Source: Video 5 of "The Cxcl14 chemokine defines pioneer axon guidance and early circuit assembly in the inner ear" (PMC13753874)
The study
The authors film living zebrafish embryos to follow how the first (pioneer) axons of the statoacoustic ganglion (SAG), which serves the inner ear, grow among neighbouring axons, including those of the posterior lateral line (pLL), and test what Cxcl14 does in this process.

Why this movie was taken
It is one of two example movies of cxcl14 crispants, embryos injected with Cas9 and three guide RNAs against cxcl14; no control is shown alongside. Single greyscale panel of confocal images; the signal is most likely neurod1:eGFP, which labels sensory neurons and their axons. The caption says red arrowheads mark SAG pioneer axons; the yellow dots are not explained. Orientation is not labelled. The field shifts in the frame, probably from drift correction. Frames every 15 min; scale bar 10 µm. The caption gives 22 to 25 hours post-fertilisation, but the printed clock runs from 00:00:00 to 10:00:00 (probably h:min:s), so the exact stage is unsure.

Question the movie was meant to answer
How do SAG pioneer axons and pLL axons behave over time in an embryo with cxcl14 disrupted?

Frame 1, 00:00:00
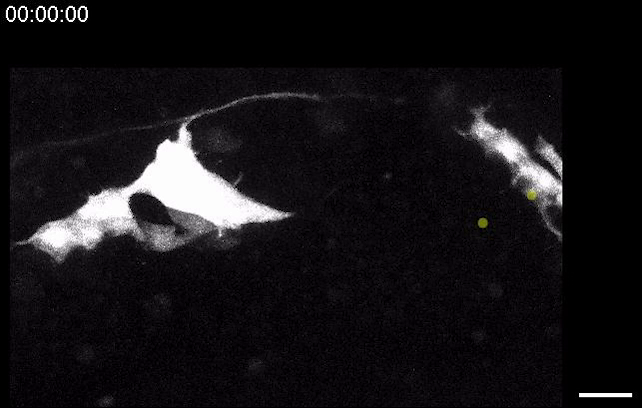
Sensory neurons of the inner ear and lateral line are wiring up here. Most SAG neuroblasts leave the otic epithelium, switch on neurod1 and gather into a ganglion beside the ear, but the earliest SAG neurons do not come from the otic placode: they occupy the site first, and later neuroblasts collect around them (PMC10651105). Each SAG neuron sends one process to the hindbrain and another to the ear's sensory epithelium, while pLL neurons build their own ganglion behind the ear. Pioneers must find a route using environmental cues and neighbouring axons, and later axons can follow them. Cxcl14 is a candidate cue, and its gene is disrupted in this embryo, probably mosaically, as is usual in crispants.

At the outset, neurons have already assembled and begun projecting. The large ganglion, probably the SAG together with the adjoining anterior lateral line ganglion, is packed with neurod1-expressing cells; its dimmer cells may be younger neurons or lie deeper. A short stalk from its apex meets a thin fibre running both ways, as expected if central axons have reached the hindbrain and bifurcated, though a passing axon could look the same. One arm fades out roughly 40 µm from the stalk, short of the second cluster. That cluster, probably the pLL ganglion, bears fine protrusions, some reaching into the gap, so its neurons look exploratory. Without a control, nothing here can yet be attributed to Cxcl14 loss.

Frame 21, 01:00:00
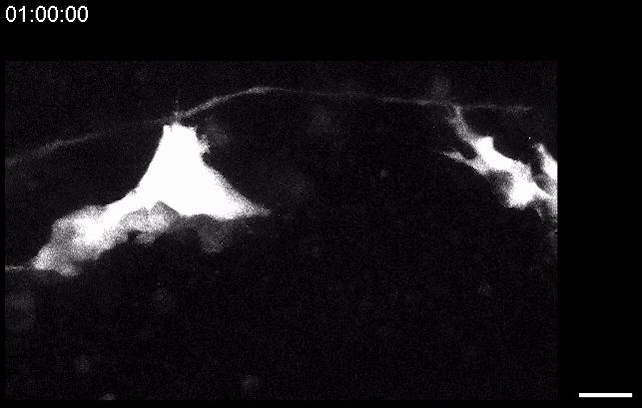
A long axon tract is advancing past the ear, and the pLL neurons are now reaching it. The fibre's leading arm lengthens by roughly 25 µm in an hour, passing the near end of the second ganglion, so its growth cone still finds a permissive route. In other movies from this paper a tract in the same position links the apex of the large ganglion with the pLL root along the hindbrain, so this is probably a central tract rather than a process growing toward the ear. By 00:45 a pLL process has extended to the fibre, and at 01:00 the two appear to touch. The tract had nearly reached this region before that meeting, so pLL contact probably did not start its growth. The segment beyond could instead be pLL axon turning along the tract; overlap in depth could also mimic contact.

At the ganglion's apex, fine processes come and go, and the single stalk becomes broader, perhaps as followers join. The stalk's link to the fibre looks interrupted at 00:30, so a passing axon remains possible. Within the ganglion, the gap opens at its edge, then fills with neurod1-expressing cells, probably by cell rearrangement as it compacts.

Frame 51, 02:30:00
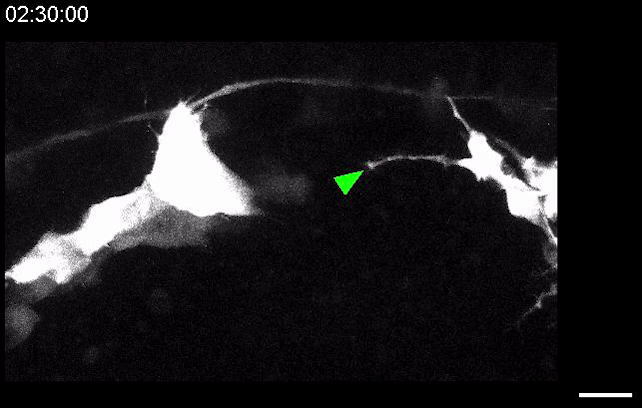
A pLL neuron is now sending a second process into the gap toward the SAG, separate from the established tract. Arrowheads follow this process from 01:30; they probably mark a pLL axon entering otic territory, a behaviour that the caption of the paper's other crispant movie names. It probes obliquely at 01:30 and pulls back slightly by 01:45. It then extends and turns to run roughly parallel to the tract, and is about 18 µm long by 02:15, after which it gains little. Its advance, about 10 µm/h net, is slower than the tract's earlier growth, as if its growth cone were sampling with weaker guidance. In another movie of this study, of an embryo with no stated manipulation, pLL neurons put out only short protrusions on this side. The long process may therefore be unusual, but one embryo cannot tie it to Cxcl14 loss.

The pLL link to the tract persists and thins into a taut strand, so a stable axonal contact looks more likely than chance overlap. At the SAG apex, paired strands now run into the tract, supporting an origin in this ganglion and follower fasciculation. A fine process from the SAG's underside at 01:45 is gone by 02:00. A branched pLL process also appears at the opposite side of that ganglion, perhaps an early peripheral projection.

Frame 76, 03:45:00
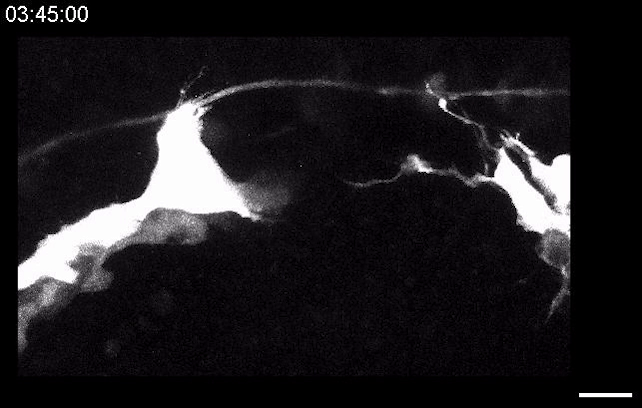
The pLL growth cone makes a real bid toward the SAG, then loses ground. Its second process extends about 10 µm between 02:30 and 03:00, bending away from the tract toward the SAG's underside but stopping short of the bright ganglion. It retracts by roughly 7 µm by 03:30, then regrows by about 4 µm on a shallower course. The fast burst shows that the slow growth noted earlier was more a pause than a limit. Such a cycle suggests that its adhesions are not being stabilised, either for want of a cue or during normal sampling. A swelling persists partway along the shaft, perhaps a branch point or accumulated membrane.

The pLL cell bodies shift several micrometres away from the SAG while the link to the tract stays anchored and roughly doubles in length, which supports true adhesion. The tract beyond it brightens, probably as axons join. A fine process projects past the tract from the SAG apex at 03:45, and dim cells rearrange beneath the SAG, perhaps newly arriving neuroblasts.

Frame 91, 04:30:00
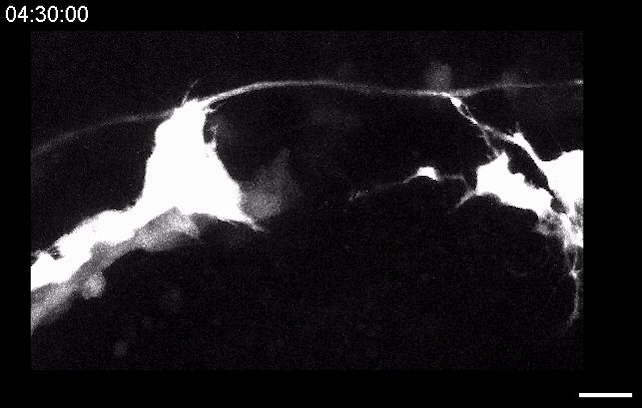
The pLL neurons are consolidating their link with the tract while their stray process toward the SAG stays unstable. A second pLL lobe reaches the link by 04:00 and tapers into it by 04:30, where the link looks multi-stranded. Follower axons are probably fasciculating along the first contact, while the curled process that projected past the tract at 03:45 is gone. The tract on the SAG side of the link nearly doubles in brightness by 04:30, while its stretch near the SAG hardly changes, so pLL axons are probably turning along the tract in this direction too.

The stray process extends about 5–7 µm by 04:00, veering farther from the tract, then stalls and pulls back slightly. By 04:30 its distal shaft is fainter, and its swelling has become compact and bright. Cytoplasm may be gathering there as the arm weakens, though tilting out of focus could also dim it. The near pLL lobe shifts a few micrometres back toward the SAG and puts out a short new process from its base, so exploration continues.

The SAG begins to explore from its lower corner, where a short process extends about 4–5 µm by 04:15 and is shorter again at 04:30. Beside the SAG, a dim cell brightens and develops a pointed extension, perhaps a young neuron raising neurod1 expression or moving into focus.

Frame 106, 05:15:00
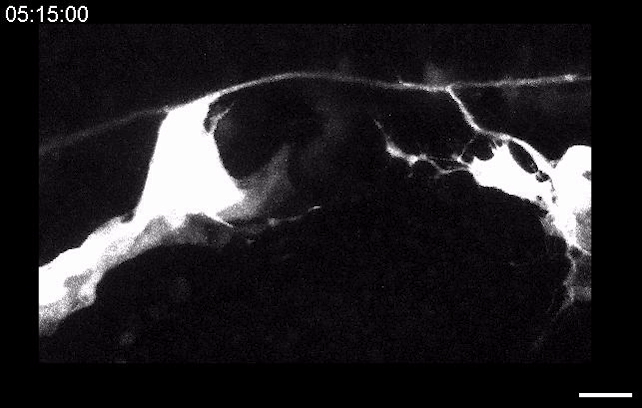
The pLL neurons' stray process has abandoned its route toward the SAG and is now re-aiming at the tract. Its faint distal arm, about 13 µm long, shortens by 04:45 and is gone by 05:00. The swelling survives, sprouts side processes and then advances several micrometres with a tip bent toward the tract. This supports the earlier idea that cytoplasm gathered there while the arm weakened: it probably acted as a reserve for a new growth cone.

Meanwhile a SAG neuron tries again from the ganglion's lower corner. The earlier short process has withdrawn by 04:45, then a thin, beaded one heads toward the pLL side from 05:00, reaching roughly 10 to 15 µm by 05:15. It does not meet the pLL process, and could be a peripheral axon or transient exploration.

The link's strands zip into one taut bundle. Beyond it, a bright front moves about 12 µm along the tract in 30 minutes, matching the tract's own early pace. It is probably a follower's growth cone, perhaps from the pLL. Cxcl14's part in this remains undetermined.

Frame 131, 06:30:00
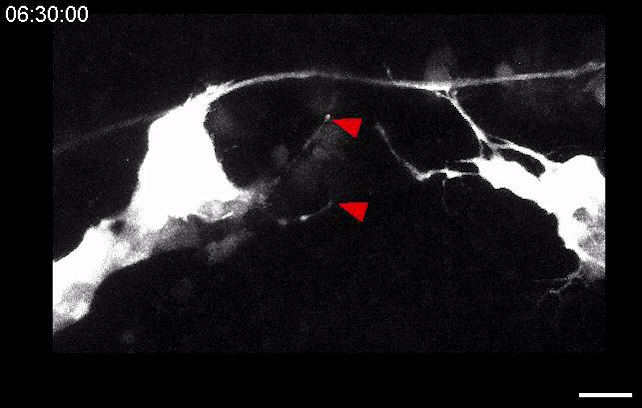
SAG neurons are now exploring with two fine processes from the ganglion's lower corner, which the arrowheads identify as the pioneer axons; the long tract is a separate, older pathway. The lower pioneer gains only about 3 µm by 05:30, then stalls as a beaded thread. The upper one is distinct by 05:45 and runs obliquely beside a dim elongated cell, with a bright tip about 20 µm from the corner that barely moves after 06:15. That cell may be its substrate, or the process may be its own extension; in the study's other movies, too, pioneers emerge among dim cells beside the bright ganglion.

The pLL stray process keeps resampling. Its tip collapses into a broad growth cone, curls away from the tract by 06:00, then regrows roughly 12 µm toward the tract by 06:30, straightening as its swelling spreads out. It ends about 10 µm from the upper SAG tip without visible contact. The pLL link stays anchored while its roots rearrange. In a movie of an embryo with no stated manipulation, a pioneer runs fairly directly toward the pLL root; whether the stalling here reflects Cxcl14 loss remains open.

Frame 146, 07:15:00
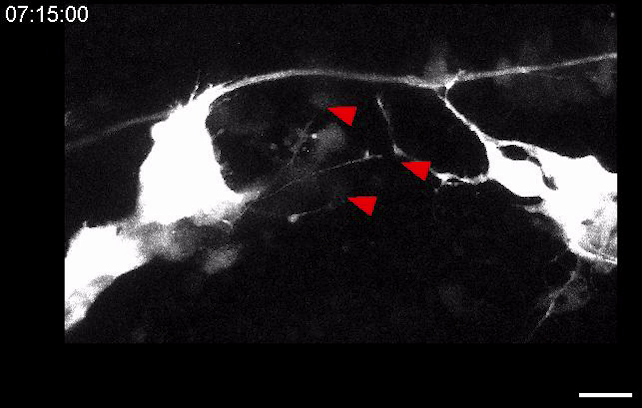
SAG neurons now commit to a third, faster-growing pioneer. A thin axon, first marked at 06:45, leaves the ganglion's lower corner between the two earlier pioneers and gains roughly 6 µm every 15 min, close to the long tract's early pace. Stalling is therefore not general to pioneers in this embryo. By 07:15 its tip, with a small side protrusion, lies about 2–3 µm from the elbow of the pLL stray process. The elbow was present before the tip came near, so the pLL process may be a guide or target, but contact is not resolved.

That pLL process advances about 5 µm toward the tract and remains just short of it, while a fine downward side process at its base comes and fades. The upper SAG pioneer lengthens briefly at 06:45, then falls back and looks dim and broken among bright puncta, suggesting retraction or a failing process. The lower one stays stalled. The pLL's opposite-side projection lengthens, probably as a peripheral axon.

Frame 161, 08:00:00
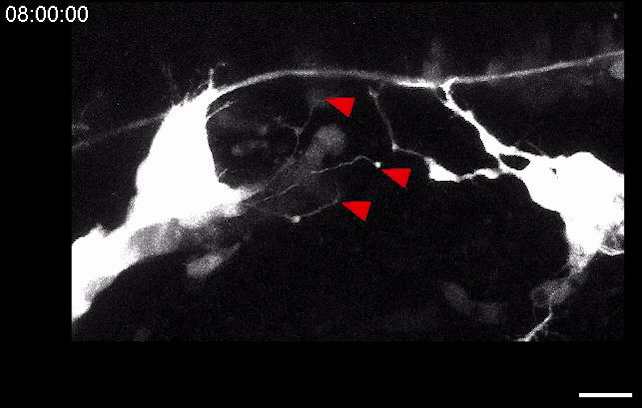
The fast SAG pioneer reaches the pLL stray process, then lets go. Its tip apparently meets the elbow at 07:30 and extends about 2–3 µm past it by 07:45. By 08:00 it has pulled back 5–6 µm, with a kinked shaft and a bright terminal bulb aimed away from the elbow. The bulb suggests a collapsed growth cone, so if contact occurred, its adhesion did not last. Repulsion, weak adhesion or normal sampling could all explain this, and Cxcl14's role stays open.

The upper SAG pioneer is continuous again, with a broadened tip and a curved side branch, so my reading of a failing process was probably wrong. The lower one shows a clearer, upturned shaft but hardly advances.

The pLL stray process thickens at its base; this material condenses into a swelling by 08:00, while its thinner distal arm still stops just short of the tract. The tract on the SAG side of the pLL link remains bright, at about the level it had at 06:15–06:30, so this interval gives no clear sign of further pLL axons turning that way.

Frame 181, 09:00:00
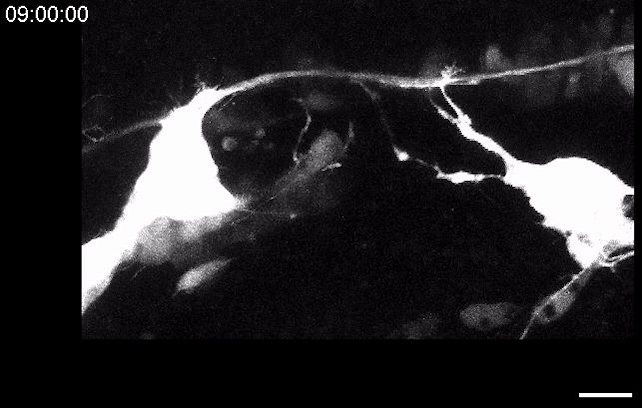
The SAG pioneers diverge: the fast one retreats while the lower one breaks its stall and turns upward, and the pLL neurons' stray process completes its return to the tract. The fast pioneer withdraws by about 7 µm over the hour, ending as a short thick stub beside the dim elongated cell and well clear of the pLL elbow. That is sustained retraction rather than a brief sampling pause, perhaps because its growth cone found no stable adhesion. The lower pioneer bends up from its bead at 08:15, and by 08:30 a continuous arc runs from the bead to the dim cell's far side. The short process hugging that side by 08:45–09:00 is therefore probably its leading end, although the arc behind it fades and overlap with the fast pioneer's base leaves some doubt. The dim cell may be its substrate. The upper pioneer apparently reaches toward the tract at 08:15, then falls back, drops its curved side branch and thickens without net gain.

The pLL distal arm appears to merge with the tract by 08:45 and bends toward the SAG, and a varicosity forms at its elbow, probably cytoplasm moving outward. At the main link, strands unzip near the tract and filopodia fan out past it, so this contact is still exploratory. Whether the fast pioneer's retraction reflects Cxcl14 loss needs controls.

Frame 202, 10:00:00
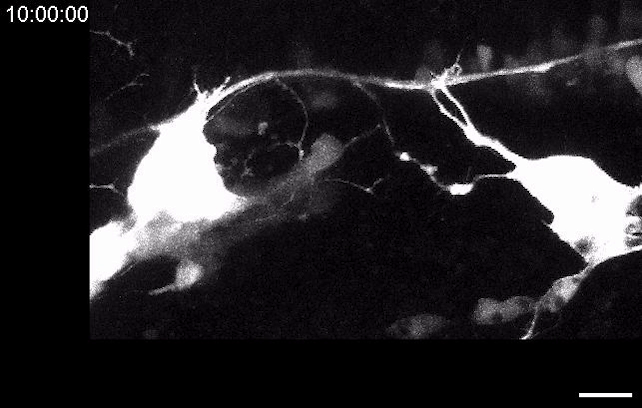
The SAG pioneers are growing again, and two now reach other axons. The lower pioneer's probable leading end turns away from the dim cell toward the pLL stray process by 09:30, with a bulbous tip; by 09:45 a faint extension spans the gap, and at 10:00 it clearly meets the pLL distal arm, well beyond the elbow where the fast pioneer let go. The upper pioneer climbs to the long tract and appears to join it by 10:00, while a side branch from its base loops back toward the SAG. Both contacts look like axon-on-axon adhesion, though overlap in depth remains possible. The fast pioneer's stub regrows into a thin axon with a forked tip, so the sustained retraction I described was part of a longer sampling cycle. Pioneers here can therefore regrow and reach neighbouring axons. In the paper's other crispant movie a pioneer also joins the tract partway along, then lets go about four hours later, so contact here need not be permanent.

The pLL stray process stays joined to the tract while its cytoplasm gathers into beads. Its ganglion extends and withdraws a short protrusion, and the main link unzips further into two strands. Beyond the link, a bright front advances roughly 6 µm from 09:30 to 10:00, probably another follower's growth cone.

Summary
Sensory neurons build these circuits by testing routes with growth cones and stabilising contacts with other axons. The long axon tract, probably central, came first, advancing about 25 µm in the first hour (00:00–01:00). pLL neurons reached it by about 00:45–01:00, and their link persisted, apparently gaining strands. The tract brightened on both sides of the link from about 03:00 to 04:30, as if pLL axons were turning both ways along it. From 01:30 a second pLL process headed toward the SAG side. It lost its distal arm by 05:00, regrew toward the tract and appeared to join it by 08:45–09:00.

SAG pioneers emerged later from the lower corner of the large ganglion, among dim neurod1-expressing cells: a short process came and went at 04:00–04:45, and lasting ones appeared from about 05:00 to 06:45. Two stalled. The faster third apparently touched the pLL process at 07:30–07:45, then withdrew about 7 µm between 08:00 and 09:00 and regrew with a forked tip. The lower pioneer turned upward at 08:15–08:30, and its probable leading end met the pLL process by 09:45–10:00, while the upper one appeared to reach the tract.

The large bright ganglion probably includes anterior lateral line neurons.

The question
The movie answers the descriptive question partly. In this crispant, SAG pioneers grow, stall, turn, retract and regrow, following separate courses. At 08:00 all three marked tips end without a lasting contact; by 10:00 two apparently meet other axons, so outgrowth and contact are not abolished. pLL axons keep a durable link to the tract, but one process wanders from 01:30 until about 08:45 before joining it.

Other movies of the study give a limited comparison. In an embryo with no stated manipulation (Video 1), a pioneer runs fairly directly to the pLL root in about three hours and stays there to the end of that movie, and pLL neurons put out only short protrusions toward the ear. In the other crispant (Video 4), a pioneer joins the tract partway along and later lets go. Indirect routes and unstable contacts thus appear in both crispants, but with so few embryos, unmeasured mosaicism, uncertain stages and possible overlap in depth, the movies cannot show that Cxcl14 loss is the cause.

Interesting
1. The pLL process lost its distal arm back to a swelling, which then sprouted toward the tract (04:30–05:15). The swelling may store membrane and cytoskeleton for re-aiming. The sequence is clear; the mechanism is a guess. Imaging membrane and microtubule plus-end markers in single neurons, then laser-cutting the arm beyond the swelling, would test it.

2. The fast SAG pioneer left the pLL elbow, yet the lower pioneer's probable leading end met the distal arm at 09:45–10:00. Adhesion may vary along the pLL axon or with its age. Confidence is low, with one case each and contact unresolved. Two-colour labelling at higher axial resolution and pLL ablation, in controls and crispants, would test it.

3. Pioneers run along or arise from dim cells beside the bright ganglion, and the lower one changed course along such a cell (08:15–09:00). These could be young SAG neurons switching on neurod1, with the bright cells largely an older lateral line ganglion, or the dim cells may be a substrate. The same association appears in the study's Videos 1 and 4, so confidence in it is fairly high; identity stays uncertain. Photoconverting single dim cells and staining ganglion-specific markers would decide.

